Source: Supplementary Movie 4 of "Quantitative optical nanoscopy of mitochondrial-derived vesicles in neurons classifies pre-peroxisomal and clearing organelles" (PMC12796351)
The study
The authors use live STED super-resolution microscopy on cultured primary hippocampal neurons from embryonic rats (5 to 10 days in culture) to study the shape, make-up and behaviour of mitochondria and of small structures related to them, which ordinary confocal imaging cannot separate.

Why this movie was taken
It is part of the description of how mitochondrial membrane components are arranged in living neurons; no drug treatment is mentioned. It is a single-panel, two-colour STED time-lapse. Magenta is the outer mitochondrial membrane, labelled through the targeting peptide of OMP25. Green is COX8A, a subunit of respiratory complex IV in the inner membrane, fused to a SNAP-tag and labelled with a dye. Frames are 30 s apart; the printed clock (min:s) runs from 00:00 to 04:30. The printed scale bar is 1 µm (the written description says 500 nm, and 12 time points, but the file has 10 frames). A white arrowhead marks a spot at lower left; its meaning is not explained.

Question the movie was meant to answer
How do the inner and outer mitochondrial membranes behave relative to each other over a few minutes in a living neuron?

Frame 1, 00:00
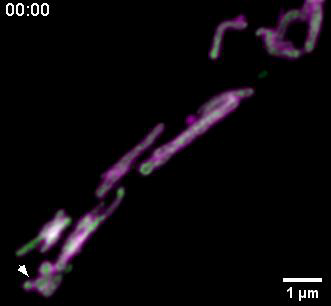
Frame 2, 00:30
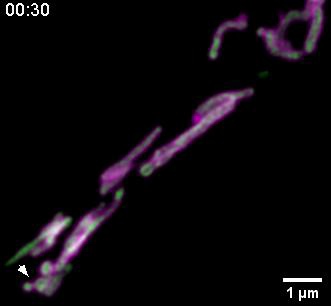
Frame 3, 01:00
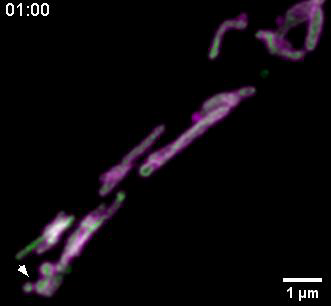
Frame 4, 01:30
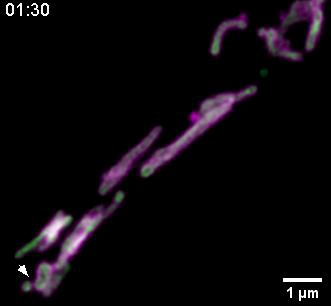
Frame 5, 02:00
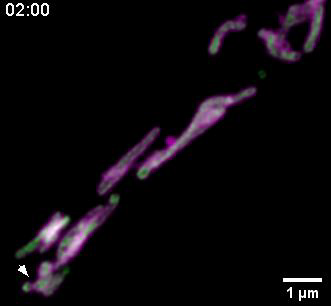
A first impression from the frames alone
A COX8A-rich, OMP25-poor tubule extends, recoils, then thickens and gains OMP25. The frames show a thin process dominated by COX8A, with OMP25 far weaker than in its parent. It lengthens to a point by 00:30, is blunt and shorter by 01:00, and from about 02:30 becomes thicker with a more visible OMP25 border. Motor-pulled mitochondrial tubules are known in other cells, but a tubule poor in the outer-membrane marker and rich in a complex IV subunit is not the simple expectation, since an outer membrane should cover it. Inference: the overexpressed outer-membrane peptide may be excluded from, or slow to enter, a narrow, highly curved tubule, or the outer membrane there may have a distinct composition. Focus or tubule width could also change the ratio.

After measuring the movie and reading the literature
Thin mitochondrial tubule starts poor in outer-membrane marker
In one living rat neuron, one thin finger of a mitochondrion stretches and springs back within a minute; it starts with unusually little outer-membrane label for its inner-membrane label, and later gets wider and brighter in both labels, more so in the outer one, for a reason this movie cannot settle.

What cannot be settled comes first: this is one tubule in one 2D movie, and no z-stack, second outer-membrane marker, dye swap or bleaching test exists. The cause is untested.

The first reader's description holds. A thin process on the bright short mitochondrion lengthens by about 0.36 µm between 00:00 and 00:30, recoils by about 0.31 µm by 01:00, then keeps its length while its COX8A width grows from about 115-140 nm to about 190 nm. Its OMP25/COX8A ratio stays at 0.61-0.67 for two minutes, then climbs to 0.98, while the rest of the field stays at 1.53-1.56. Early on it is lower than about 99% of roughly 500 skeleton points elsewhere, and pixels of equal COX8A brightness elsewhere have more OMP25. Registration, saturation, bleaching or clipping alone do not produce this.

It is not bare inner membrane: OMP25 runs along it and is the wider label in 9 of 10 frames.

The first reader's cause, exclusion from a narrow tubule, is weakened by a count. Of five other connected ends, two are clearly OMP25-poor and three are not, and the three include two that look thin by eye. Nor does the parent lose OMP25. Filling from the neck is unclear: at 00:30 the ratio does fall from neck to tip, as slow entry predicts, but in frames 1, 3, 4 and 5 it is lowest near the neck.

The late rise occurs in both colours, OMP25 2.4-fold and COX8A 1.6-fold, and the object's total OMP25 rises 17% as the field fades 14%. An unconnected spot behaves the same way. Thickening or movement into focus, with unequal channel response, is therefore my leading account at about 45%. Against it, the tubule was narrow rather than blurred when dim, and thickening alone should favour the inner membrane. An overlapping second mitochondrion remains possible.

No other movie carries COX8A. Movie 6 has one thin tubule that extends and retracts with visible OMP25.

The paper discusses asynchronous membranes in this movie, and its legend names protrusions with both membranes or outer only, not this one. The nearest opened paper, PMC10998583, describes Omp25-marked tubules that extend and retract, with outer membrane but no matrix. What is left as new is one partial, reversed imbalance, of unknown cause.

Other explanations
1. OMP25 excluded from, or slow to enter, a narrow tubule (first reader), about 20%. FOR: ratio lowest while narrow, rises with width; at 00:30 the ratio falls from neck to tip (1.6 to 0.5), as slow entry would give; at 04:30 the proximal part (1.02) is slightly above the middle (0.86). AGAINST: in frames 1, 3, 4 and 5 the minimum is near the neck (24-28 px) and the ratio is higher towards the tip; the neck bins include the parent's side stub, so neither pattern is clean. The parent loses no OMP25. Counting ends in this movie: 2 of 5 other connected ends are clearly below the field ratio (neighbour upper 0.71-1.01; long mitochondrion lower 0.98-1.37), and 3 of 5 are not (1.42-1.76; 1.48-1.93; 1.66-2.41). Those not depleted include the two that look thin by eye (long mitochondrion upper end, dim mitochondrion upper end; widths not measured). So narrowness alone does not predict depletion. Fast mixing of a tail-anchored protein is general knowledge, not tested.

2. Two overlapping mitochondria of different composition, perhaps mixing later, about 25%. FOR: brightest object, two ends on each side, COX8A-rich at both the tubule and the upper-right end (0.76, rising to 1.38). AGAINST: COX8A continuous at the neck (106-111 levels against about 117). The upper-right end moved under a fixed disc, so its rise is weak; 2D cannot exclude overlap.

3. Inner membrane herniated without outer membrane, about 3%: OMP25 lies along the whole tubule and is wider in 9 of 10 frames.

4. Channel shift or motion between scans, about 2%: offset ≤0.05 px; the low ratio persists when the tubule is still.

The remainder is unassigned.

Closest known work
Nearest: PMC10998583 (opened, passages). Same: thin tubules marked with Omp25 extend and retract or break; pulling can separate the membranes. Differs: there the tubule has outer membrane without matrix, the reverse imbalance, in COS-7 cells. LEFT AS NEW: one partial, reversed imbalance (complex IV-rich, OMP25-poor) in one neuronal tubule, cause unknown.

PMC7478960 (opened, passages): KIF5B-driven tubulation, thin (≤200 nm) and thick tubules labelled with TOM20-GFP. Same motion and width. No outer-to-inner ratio in the passages read.

PMC7616637 (opened, passages): inner membrane herniates through VDAC pores, giving vesicles lacking TOM20 and OMP25. Same: inner-rich, outer-poor. Differs: about 0.5 µm vesicles, no outer membrane.

PMC6712041 (abstract only): COX8A-SNAP STED of cristae in HeLa.

PMC10783438 (abstract only): diffusion barriers in yeast mitochondrial membranes.

PMC12796351: source paper.

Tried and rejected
Rejected as sole causes: channel misregistration (≤0.05 px); saturation (0-10 saturated OMP25 pixels in the parent, no saturated COX8A); global colour drift (field ratio 1.53-1.56); display floor. A clear OMP25 front from the neck was not seen, but this test is weak: frame 2 does fall from neck to tip, and the parent's stub enters the neck bins. Transfer conserving OMP25 was not seen (object total +17%), but this is not a closed budget if focus changes.

Measurement faults: the 'neighbour' mask leaked in some frames and was not used. First fixed boxes for small spots missed them. Several fixed tip discs lost moving targets. Ratios depend on disc size: arrowhead vesicle 0.75-1.00 with a small centred disc, 1.27-1.52 with a large one that includes neighbouring membrane; the neighbour tip 0.60-0.76 against 0.71-1.01. The small discs favour COX8A, so the 'COX8A-rich ends' pattern is stated only for ends low by the large disc.

